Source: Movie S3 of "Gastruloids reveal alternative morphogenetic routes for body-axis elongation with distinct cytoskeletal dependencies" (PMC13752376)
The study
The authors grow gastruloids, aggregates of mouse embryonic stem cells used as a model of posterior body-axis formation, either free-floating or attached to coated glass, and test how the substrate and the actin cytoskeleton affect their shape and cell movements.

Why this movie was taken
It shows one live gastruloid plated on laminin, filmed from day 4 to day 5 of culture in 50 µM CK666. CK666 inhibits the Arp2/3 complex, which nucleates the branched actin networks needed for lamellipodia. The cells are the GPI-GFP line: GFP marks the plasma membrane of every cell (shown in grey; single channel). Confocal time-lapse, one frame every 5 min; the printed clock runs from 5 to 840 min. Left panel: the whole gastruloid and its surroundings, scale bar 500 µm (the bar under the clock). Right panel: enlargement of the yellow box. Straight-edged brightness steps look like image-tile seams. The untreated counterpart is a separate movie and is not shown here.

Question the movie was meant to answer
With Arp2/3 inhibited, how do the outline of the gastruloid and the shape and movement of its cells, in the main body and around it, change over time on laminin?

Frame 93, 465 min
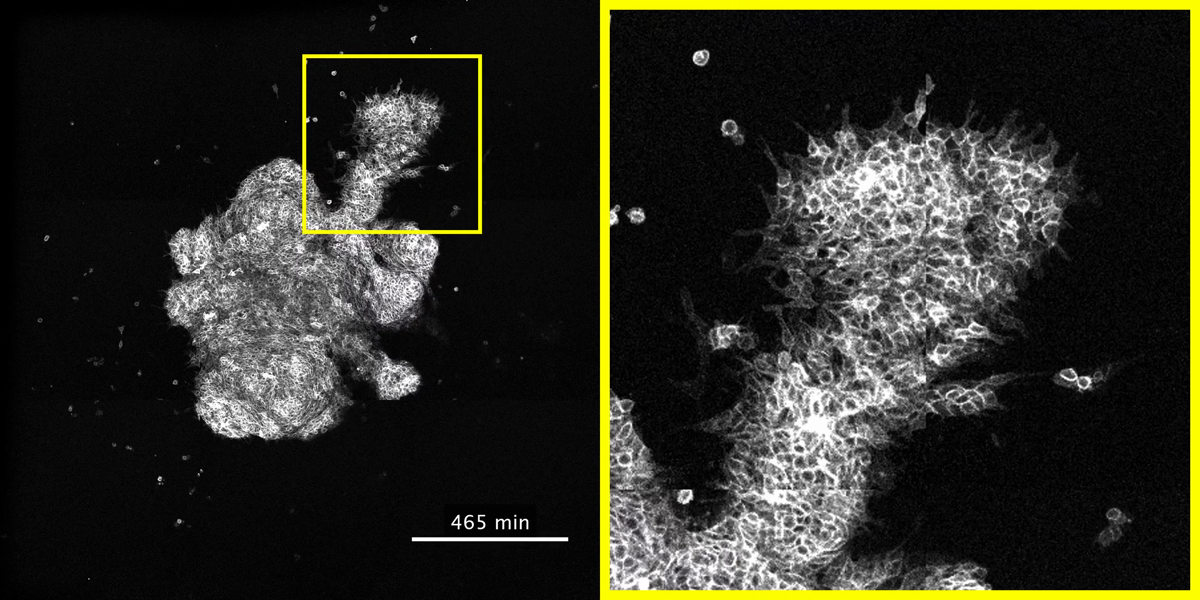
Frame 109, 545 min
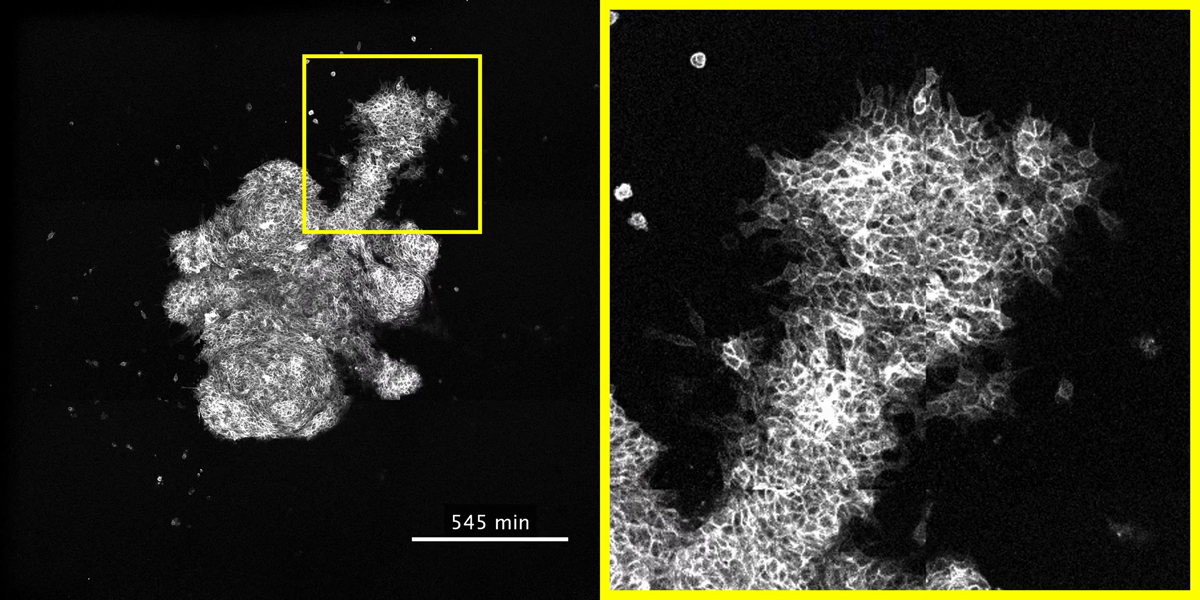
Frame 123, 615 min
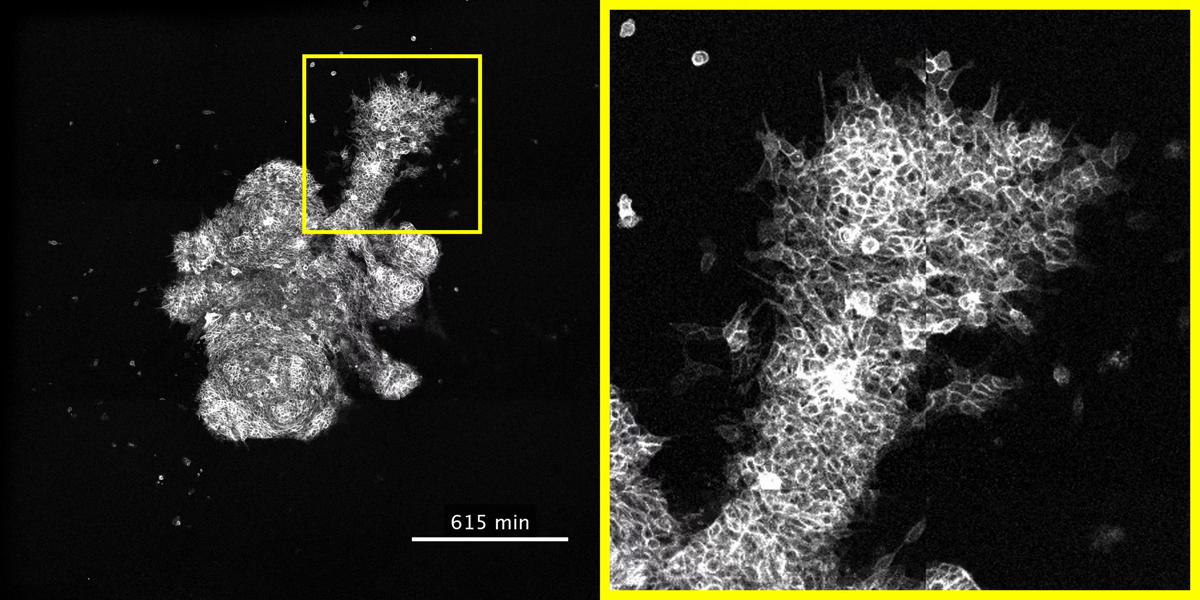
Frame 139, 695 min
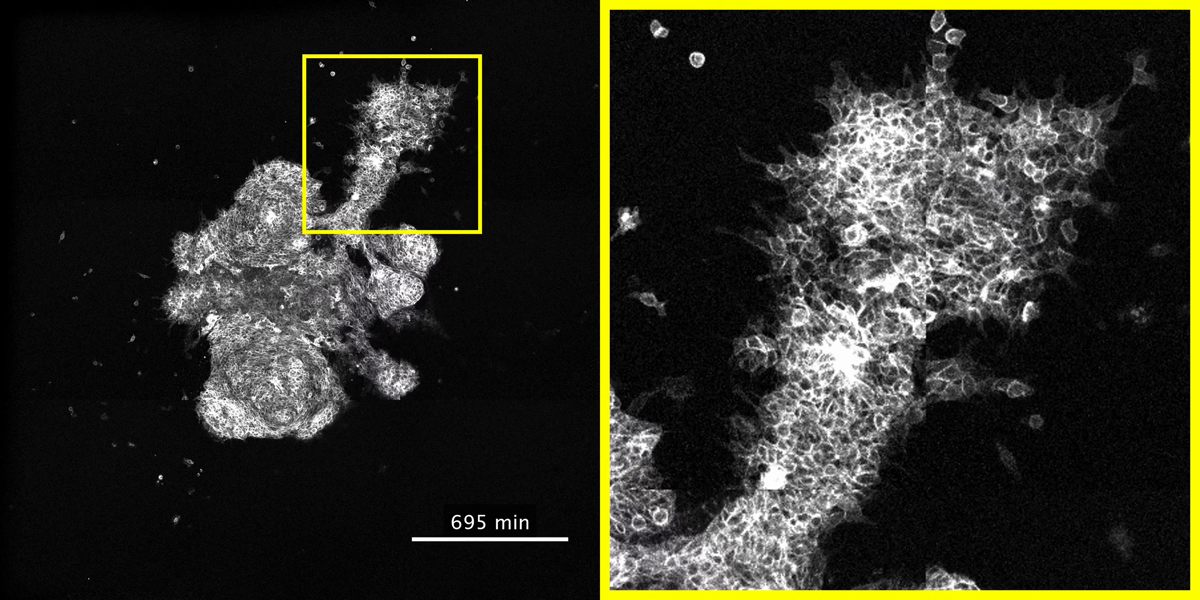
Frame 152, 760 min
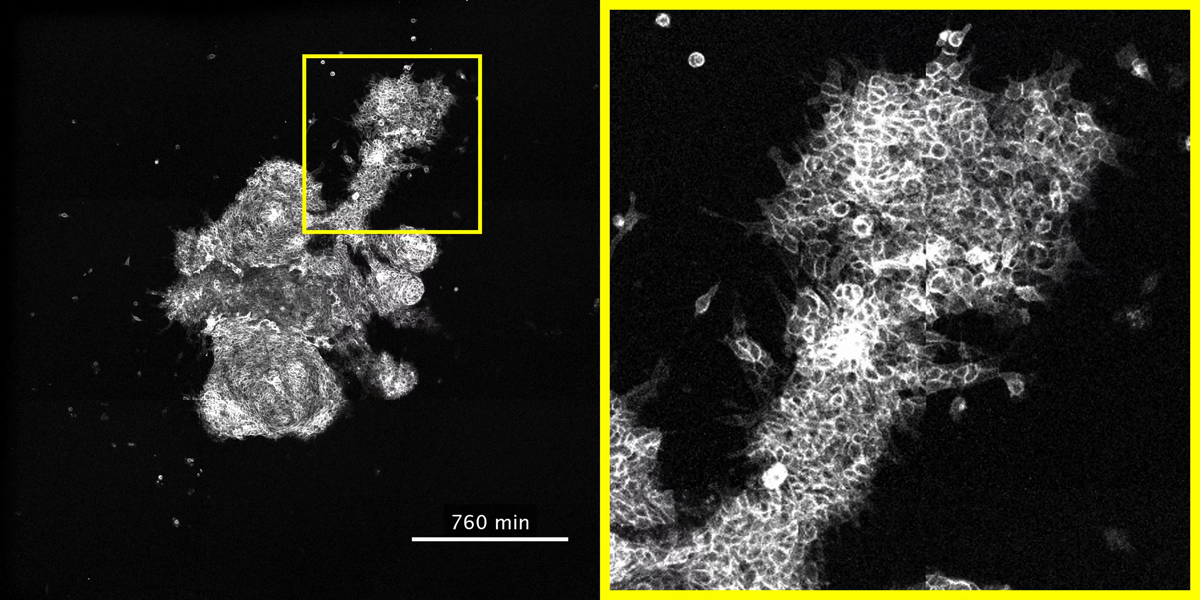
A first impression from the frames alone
Stalk tissue slides past a file of edge cells that stays nearly fixed to the laminin. Seen: at about 465-505 min the bright focus in the stalk lies closer to the body than the base of the pointed file, or level with it. By about 760-790 min the focus lies clearly farther toward the tip than the file. By eye the file base shifts only a few tens of micrometres, while the focus and surrounding stalk cells move roughly two to three times as far. Inference: the flank cells are anchored while the core streams past, so tissue shears or neighbours are exchanged along the margin. This argues that flank cells do not drag the core outward. Candidate drives are push from the base, pull from the head, or internal rearrangement. The notes report stalk streaming and the file's cycles, but not this overtaking.

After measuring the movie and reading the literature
Moving stalk slips past a stalled side cluster
In one gastruloid, one small side cluster stayed in place for about three hours while the stalk beside it moved outward at about 17 µm per hour; the cluster later moved with the stalk and was drawn in.

What cannot be tested comes first: these display movies carry no adhesion marker, traction or second z plane, and S4, the other CK666 movie, was not opened. Everything below about the main movie rests on one file in one gastruloid.

The tongue of this CK666-treated gastruloid has a pointed file of about ten cells on its outer flank. The first reader saw the bright focus in the stalk overtake it and inferred that anchored flank cells are sheared by a streaming core.

The relative movement is real. Between 465 and 660 min focus, mid-stalk and adjoining stalk edge advance 53-68 px, about as many micrometres, and the file 4 or -4. Averaged velocities are 17.1 µm/h for the core, 17.9 for the edge and -2.3 for the file, whose interval includes zero. A tile artefact is unlikely, since head tissue in the file's own tile moves at 16.1 µm/h. S6, a mirrored copy of the recording, agrees.

Two parts of the original reading change. The file is not nearly fixed throughout: in frames 132-152 it moves 16-21 px against 22-26 for the stalk and is then drawn in, although its velocity alone is imprecise there. And along the tongue's axis the focus only catches up, from about 78 to about 8 px behind (arithmetic).

Where the slip happens is less certain. The edge at y 370-385 keeps pace with the core, and the bridge to the file dims from 59-80 to 21-24 grey levels and is 48 again at frame 133. That favours a cluster that loses and regains contact. Against it, the margin near y=420 lagged in frames 100-116 (about 8-12 against 21 µm/h), and the opposite flank lagged later (5.9 against 14.9 µm/h), so some grading inside the tissue remains possible. The stalk also slowed in the later window (17.0 to 12.1 µm/h in S6). The gap lies on a dim tile edge. Anchorage to laminin and the role of the bridge are inferred.

One of three other gastruloids, untreated S2, has a detached patch that drifts body-ward while its tongue extends, though not in the earliest interval. A patch left behind therefore does not require Arp2/3 inhibition.

The paper reports coherent stream flow, and Fig. S11B appears to map this tongue with the file left out or almost unmeasured. No passage read mentions the stalled file. Cells cut off from a stream are expected not to flow with it, so interest is modest.

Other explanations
1. Anchored flank with tissue shearing or exchanging neighbours along the margin (first reader). For: slower margin at y=420 in frames 100-116; opposite flank slower in frames 133-151, 5.9 against 14.9 µm/h, and its lower part 42 against 60 px in phase 1. Against: edge at y 370-385 keeps core speed; the file later moves. Neighbour exchange was not measured. Probability 0.3.
2. Stage, tile or stitching artefact. Against: head tissue in the file's own tile moves at 16.1 µm/h while the file does not. The dim gap itself may still be partly a tile-edge effect. Probability 0.03 for the movement.
3. Fixed shape with cells flowing through. Against: similar outlines of about ten cells can be followed by eye over many consecutive frames, but no cell-by-cell tracking was done. For: cells move inward along the file, about -1 px/frame in frames 116-132, and one tip cell separates. Probability 0.09.
4. File crawling backward against the flow. Phase 1 velocity includes zero. Probability 0.03.

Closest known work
Nearest, opened: PMC13752376 (source). Same: this recording, coherent stream flow by PIV, peripheral focal adhesions. Left as new: one side cluster that stalls while the stalk passes and later moves with it.
PMC12633790 (opened, passages): zebrafish presomitic mesoderm; same: balance of cell-cell and cell-matrix adhesion, discussion of shear between neighbouring tissues; differs: in vivo, no isolated cluster on a coated surface.
PMC6110746 (abstract only): followers' forces select leaders at epithelial wound margins; differs: sheet, leader selection.
PMC3016277 (abstract only): lateral line primordium deposits cell groups as it migrates; differs: programmed deposition.
Seven searches gave no report of this in gastruloids; titles and abstracts only.

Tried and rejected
Largest-component segmentation of the file: merged with the head in many frames, not used as main evidence. Fixed-threshold base edge: failed in frames 153-165. S6 as independent replicate: rejected, same recording. 'The stalk moves as a block': not kept, because part of the margin lagged. 'Stalk speed does not depend on the file': dropped, because the stalk slowed in phase 2. S5 and S7 viewed but not measured.

